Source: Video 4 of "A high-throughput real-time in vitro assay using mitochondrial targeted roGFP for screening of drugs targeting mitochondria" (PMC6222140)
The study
The authors make human cancer cell lines stably expressing a redox-sensitive GFP in mitochondria (mt-roGFP), and test it as a live-cell sensor for drug screening, alongside other markers of mitochondrial state.

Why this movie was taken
It follows two mitochondrial readouts in the same cells under the kinase inhibitor staurosporine (2 µM in the matching figure; no drug name is printed). U2OS cells expressing mt-roGFP were loaded with TMRM, a red dye retained by mitochondria with membrane potential, and filmed by confocal microscopy. mt-roGFP is excited at 405 and 488 nm; the 405/488 ratio rises with oxidation. Panels are unlabelled: top left, a green/red fluorescence overlay (exact channels not stated); top right, transmitted light (DIC); bottom left, apparently the roGFP ratio in false colour, with no colour key; bottom right, apparently TMRM. The printed clock runs from 0 to about 24.5 h (day:h:min:s). Scale bars are too small to read.

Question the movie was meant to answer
How do mitochondrial redox ratio, TMRM signal and cell appearance change over time in individual cells during treatment, and how do they relate?

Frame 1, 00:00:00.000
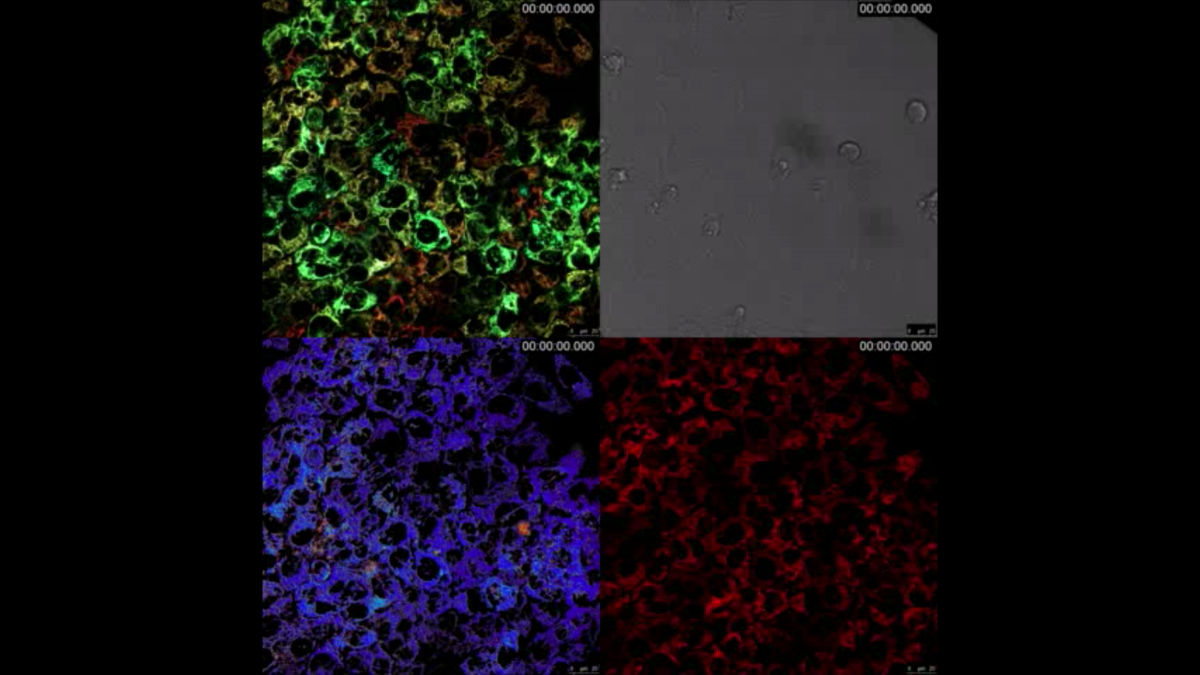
These U2OS osteosarcoma cells form a crowded sheet, and each keeps its mitochondria as a network packed around a nucleus that stays dark because neither label enters it. The respiratory chain pumps protons out of the matrix, and the resulting potential, negative inside, drives ATP synthesis and holds the cationic dye TMRM. In the matrix, NADPH-fed glutathione and thioredoxin systems keep thiols reduced; mt-roGFP carries a cysteine pair that follows this balance, probably through glutathione. Staurosporine inhibits many kinases and, in other work, triggers Bax/Bak-dependent outer-membrane permeabilisation, cytochrome c release and caspase activation. The experiment asks whether oxidation, potential loss and cell collapse coincide or follow an order in each cell.

At time zero most cells look healthy: TMRM fills perinuclear networks, so their mitochondria are energised, and the sheet lies flat, with only a few rounded or granular cells in transmitted light. The overlay varies strongly between neighbours, probably from uneven sensor expression and dye loading, yet the ratio is fairly uniform, as expected if it cancels expression; cells on the side away from the sheet's open corner sit only slightly toward the shifted side. Without a key, I take the common value as the reduced baseline. One spread cell left of centre is an exception: it holds hardly any TMRM and its ratio is moderately shifted, so it was probably depolarised and partly oxidised before filming. A few small, sharply shifted patches may be dying cells or debris.

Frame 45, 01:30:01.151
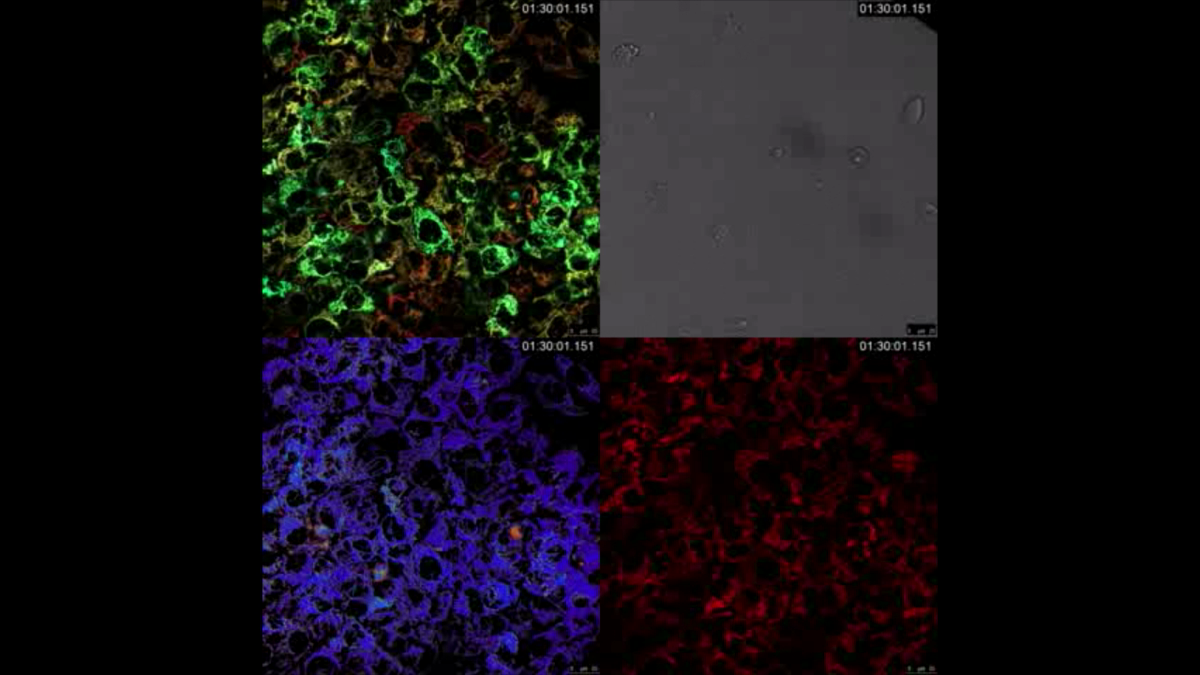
In the first hour and a half most cells hold both mitochondrial readouts near baseline, but one cell at the sheet's left edge already fails. At 1 h its dim network still holds TMRM. At 1.5 h its dye has fallen to about a third and its roGFP has roughly doubled in brightness, while its ratio is unchanged. The later image is slightly blurrier, but the sheet as a whole loses only a few per cent of its TMRM, so this is probably a real depolarisation that comes before any detectable matrix oxidation. The brighter sensor may mean that the network is gathering into the plane, or that departing TMRM no longer quenches it.

Nearly all other networks keep their starting ratio, so matrix thiol reduction is probably keeping pace with oxidant production. The few sharply shifted patches persist without spreading to neighbours, which fits isolated dying cells or debris that were there from the start.

In transmitted light, one already rounded cell becomes more coarsely vesicular or blebbed by 1.5 h, and another goes from round to oval, while the sheet does not collapse. Kinase inhibition has therefore not produced a population-wide mitochondrial failure, and most cells are probably still in a lag phase before outer-membrane permeabilisation.

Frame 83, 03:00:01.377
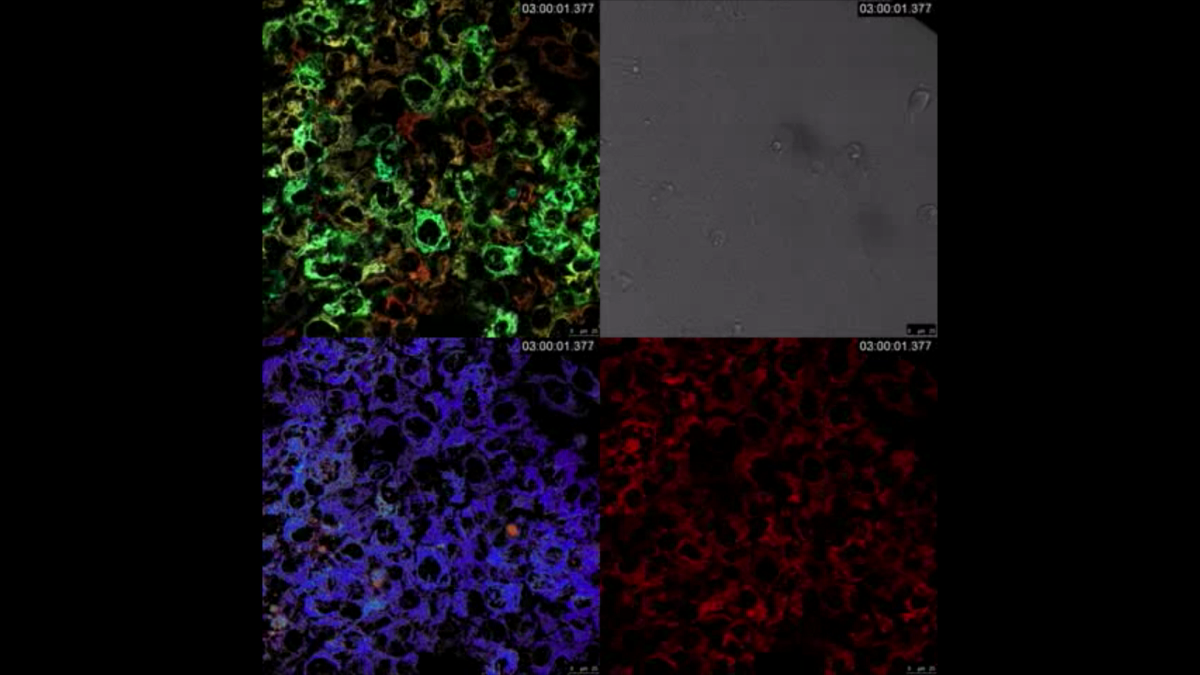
The left-edge cell that lost TMRM by 1.5 h now completes its collapse, giving the first ordered sequence of the movie, while the rest of the sheet stays energised. Its network contracts into a clump with a moderately shifted ratio by 2-2.5 h, as a newly rounded body appears there in transmitted light. By 3 h the body is granular, the sensor has dimmed and part of the clump is strongly shifted. Potential loss came first, then contraction, then oxidation. Caspases probably drive the contraction, and the matrix then loses its reducing supply; neither step is imaged.

Elsewhere TMRM still outlines the perinuclear networks and its total is within about a tenth of the start, so there is no general depolarisation. The ratio stays shifted in the same few older patches. Several networks may be gathering more tightly around their nuclei from about 2.5 h, which loosening adhesions could explain, but a small focus shift could add to the effect.

In transmitted light, the blebbed cell first becomes smoother and rounder, then by 3 h shrinks to a small dense body. It has no matching sensor signal in the plane, so it may be a dying cell or remnant lying above the sheet, and its mitochondria cannot be staged.

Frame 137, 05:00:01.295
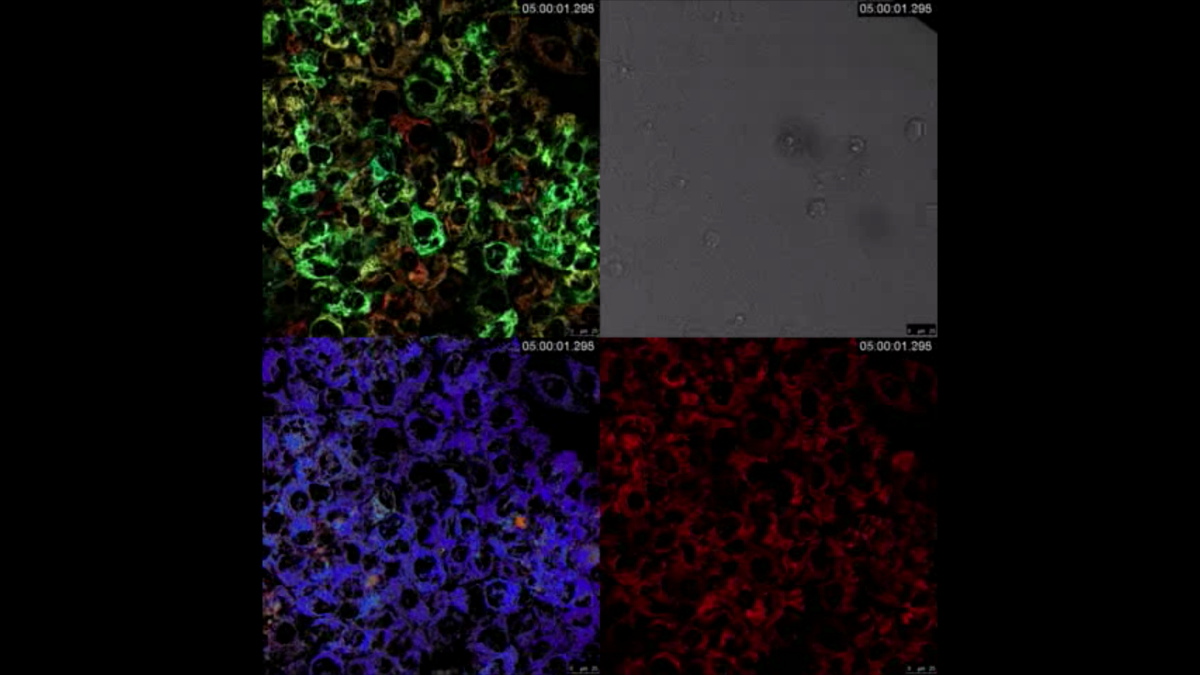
Nearly all mitochondria still hold their charge and matrix redox state at 5 h, while some cells change shape, so altered adhesion or cortical tension seems to come before any general mitochondrial failure. Many networks now outline rounder, compact rings around the nuclei, and transmitted light shows a new granular body near the middle of the sheet by 4 h that is more clearly rounded at 5 h. Kinase inhibition weakening actomyosin and focal adhesions could explain this, although mitosis or a loosely attached cell settling would also produce round bodies.

The left-edge cell that has already collapsed oxidises further: more than half of its remnant is strongly shifted by 3.5-4 h, about two hours after its TMRM loss, and a small granular body stays there in transmitted light. Its matrix reductants probably ran down only after the collapse.

A cell at the sheet's right margin becomes coarsely blebbed around 4 h, then appears smooth and oval at 5 h, so blebbing alone does not mark irreversible death. TMRM remains perinuclear without a sustained, sheet-wide fall. Other ratio shifts stay confined to old patches, and the most strongly shifted one, compact and slightly displaced, looks more like a dying fragment than an oxidising network. The lower-edge gap has not clearly widened further, which weakens the earlier suggestion of retraction.

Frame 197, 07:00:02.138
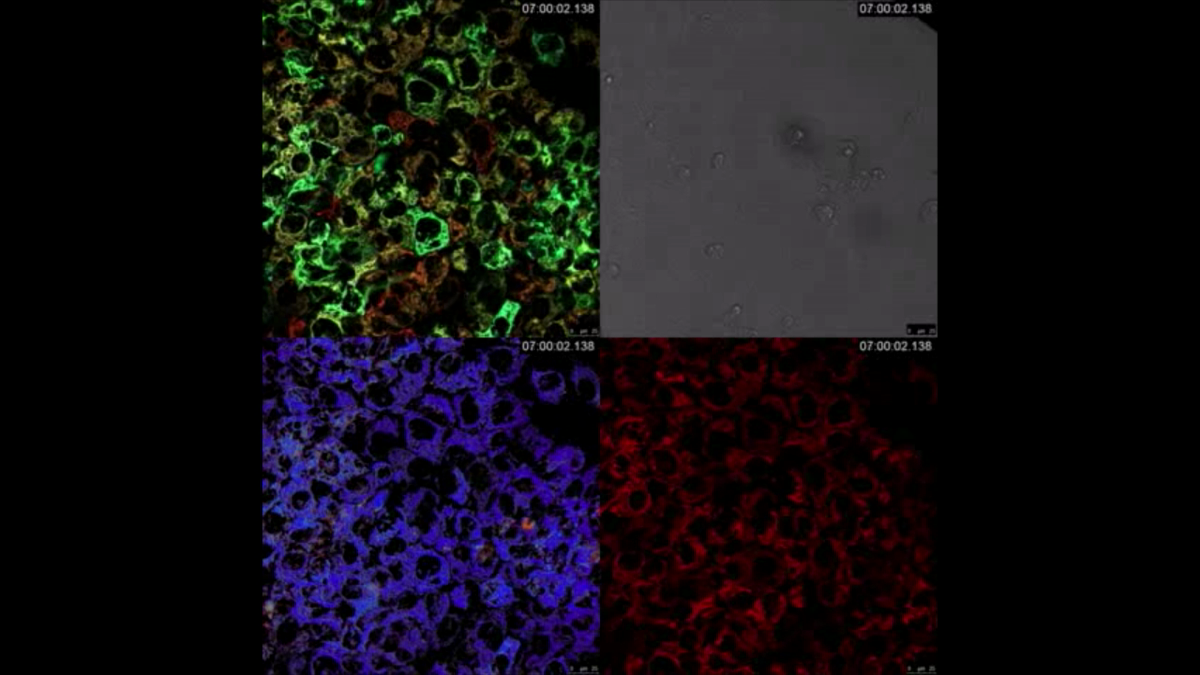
Individual cells now begin to diverge while most mitochondria stay charged and near their starting ratio. The clearest depolarisation is in the spread cell in the open corner beside the sheet. Between 6.5 and 7 h it loses nearly all its TMRM, its network becomes more compact, and its roGFP about doubles in brightness, while its ratio stays near baseline. The sensor ring is sharp in the same plane, so focus does not explain the loss: this cell lost potential before any detectable matrix oxidation, perhaps after outer-membrane permeabilisation. A brightly labelled cell at the sheet's lower edge also loses about half its TMRM in the same half hour, with only a slight ratio shift.

The TMRM-poor, moderately shifted cell left of centre takes another course. It contracts into a blurred spindle by 6 h, and a rounded body appears at that place in transmitted light by 6.5 h. Its ratio seems to drift back toward baseline by 7 h, but this is probably the cell rising out of the plane rather than its thiols recovering.

The central granular body becomes lumpier, and a faint, strongly shifted signal now overlies it, so it is probably a dying cell above the sheet. Granular bodies gather nearby, while the right-margin oval is no longer seen and may have respread or detached.

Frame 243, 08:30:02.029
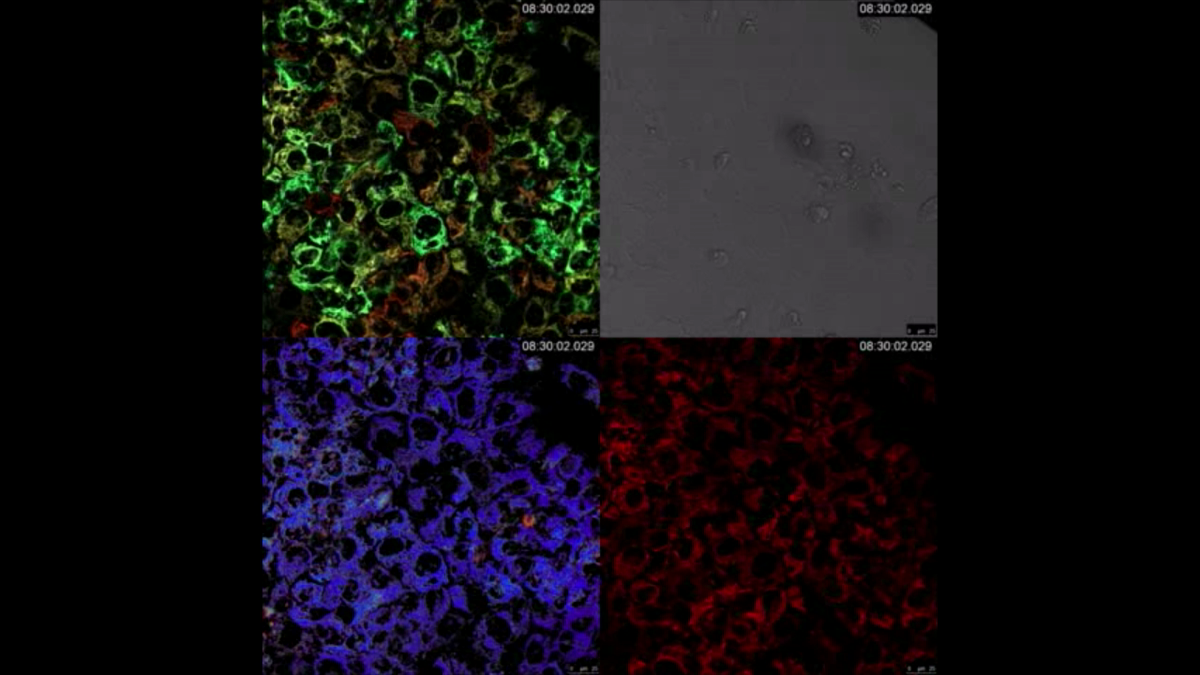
The cell in the open corner, which had lost its TMRM ring by 7 h, now collapses. Between 7 and 7.5 h its mitochondrial ring, still close to baseline ratio, shrinks into a small clump whose ratio shifts moderately. The clump persists to 8.5 h, when transmitted light shows a granular body at the same place. TMRM loss therefore precedes detectable redox change here. Caspase-driven contraction with failing NADPH supply probably explains the collapse and oxidation, though the half-hour sampling cannot separate them. A spread neighbour keeps its network near baseline, so death looks cell-by-cell.

The brightly labelled cell at the sheet's lower edge follows. It had lost about half its TMRM by 7 h with only a slight ratio shift, its network is gone by 7.5 h, and a rounded body appears at that edge in transmitted light by 8 h. It probably contracted and rounded up, after partial depolarisation.

A shifted streak reappears left of centre at 8.5 h, where a rounded body has stayed in transmitted light since 6.5 h. This is probably the spindle cell settling back into the plane, still oxidised. Across the sheet TMRM changes by only a few per cent from 7 to 8.5 h, so most cells remain energised.

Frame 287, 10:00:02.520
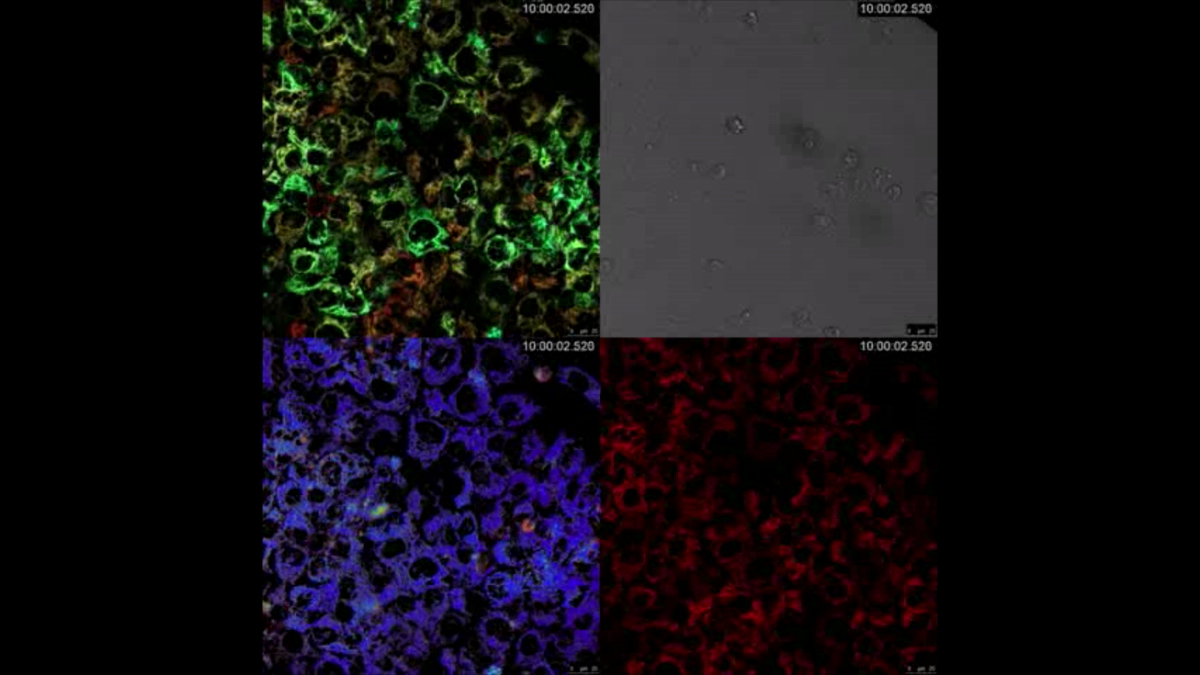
Single-cell death continues while most of the sheet stays energised. The spindle cell left of centre is now clearly a dying cell: its ratio shifts sharply by 9 h and stays high at 10 h, over a rounded, granular body in transmitted light. The open-corner clump also shifts further, about three hours after its TMRM loss, so oxidation deepens long after the potential has gone, probably as NADPH supply and thiol repair fail, although its faint sensor signal makes the ratio less reliable.

Near the centre, two TMRM-rich, sensor-poor cells disappear, one by about 9.5 h and the other by 10 h, leaving a widening gap. A bright clump with a moderately shifted ratio forms beside the first, where transmitted light gains a granular body. It may be that cell or its contracting sensor-bright neighbour, so the order of potential loss and oxidation stays unresolved.

A moderately shifted clump is clear at the lower edge from 9 h, over the rounded body already there. It is probably what remains of the brightly labelled cell that collapsed at that edge by 7.5 h. Surrounding networks keep TMRM and near-baseline ratios, despite some dimming.

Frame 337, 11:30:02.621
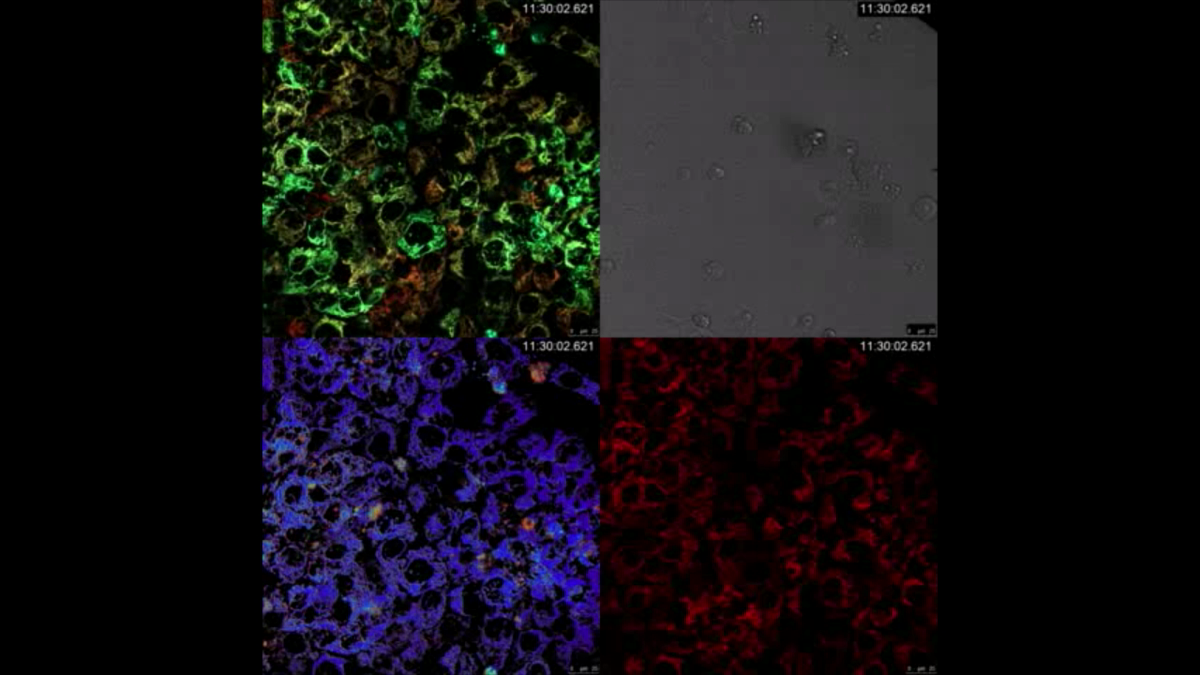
A second cell at the open corner now follows the first one's path, which strengthens the idea that potential loss precedes oxidation. The sensor-bright cell bordering that corner still has a TMRM ring at 10 h. At 10.5 h its TMRM is lost and its roGFP brighter, while the network is still spread and its ratio near baseline. By 11 h it has collapsed into a clump with a moderately shifted ratio, leaving a gap, and transmitted light shows a granular body there. Caspases probably drive this contraction within one half-hour step, as the matrix loses its reducing supply.

Oxidation then appears to deepen over hours: the clump beside the central gap shifts further by 11.5 h, while the spindle cell and open-corner remnant stay strongly shifted. Small shifted specks also appear in otherwise intact networks on the left, perhaps early local oxidation, though weak sensor signal could mimic it. Most surviving networks keep TMRM and near-baseline ratios, so kinase inhibition is still tipping cells individually.

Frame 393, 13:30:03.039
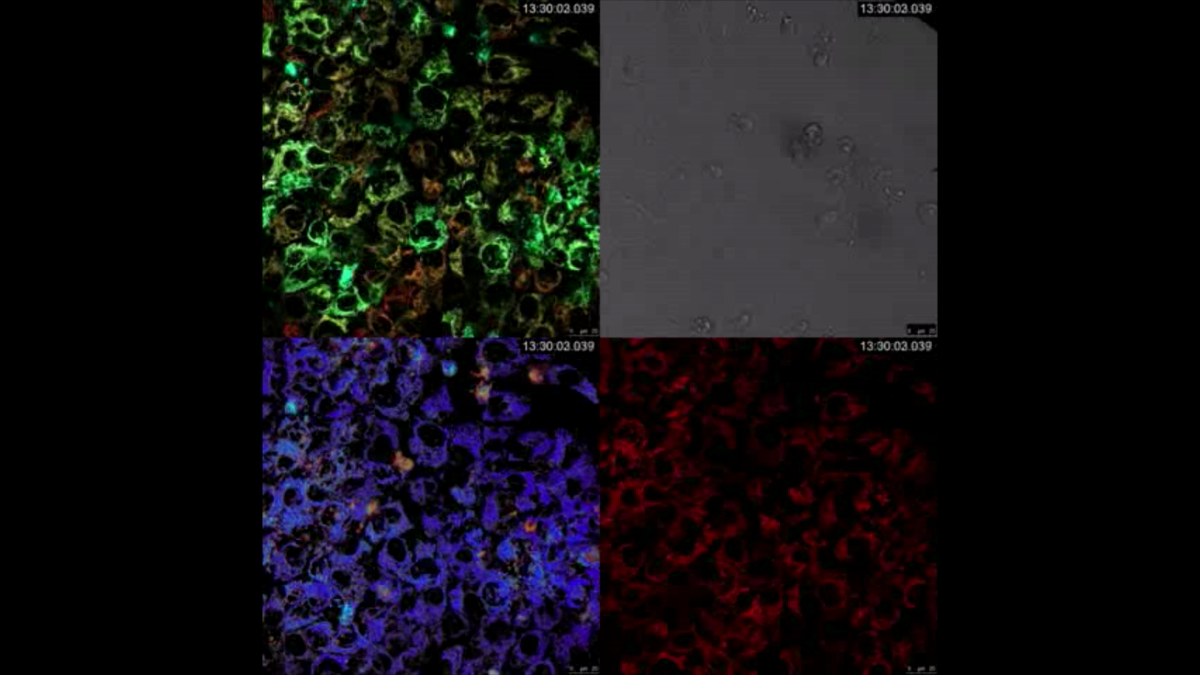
More cells now tip into collapse, and one of them clearly loses potential first. The cell bordering the open corner still has a TMRM ring at 12 h. At 12.5 h most of its TMRM is gone and its roGFP is brighter, while its network is still spread and its ratio near baseline. By 13 h it is a compact, moderately shifted clump. This is the third cell at that corner to depolarise before it contracts and oxidises.

Two others resolve less well. A sensor-bright cell near the left margin, already low in TMRM, becomes a moderately shifted clump by 13 h. A TMRM-rich cell at lower left loses most of its dye, contracts and shifts within the single step to 13.5 h. Granular or round bodies match the first two in transmitted light, but none clearly matches the third yet.

Oxidation after collapse is slower. The corner cell that collapsed by 11 h stays moderately shifted until about 12 h, then its remnants shift strongly by 13 h, probably because reductant supply fails progressively after contraction.

TMRM and near-baseline ratios persist in most cells. Death still looks cell-autonomous, perhaps reflecting different apoptotic thresholds.

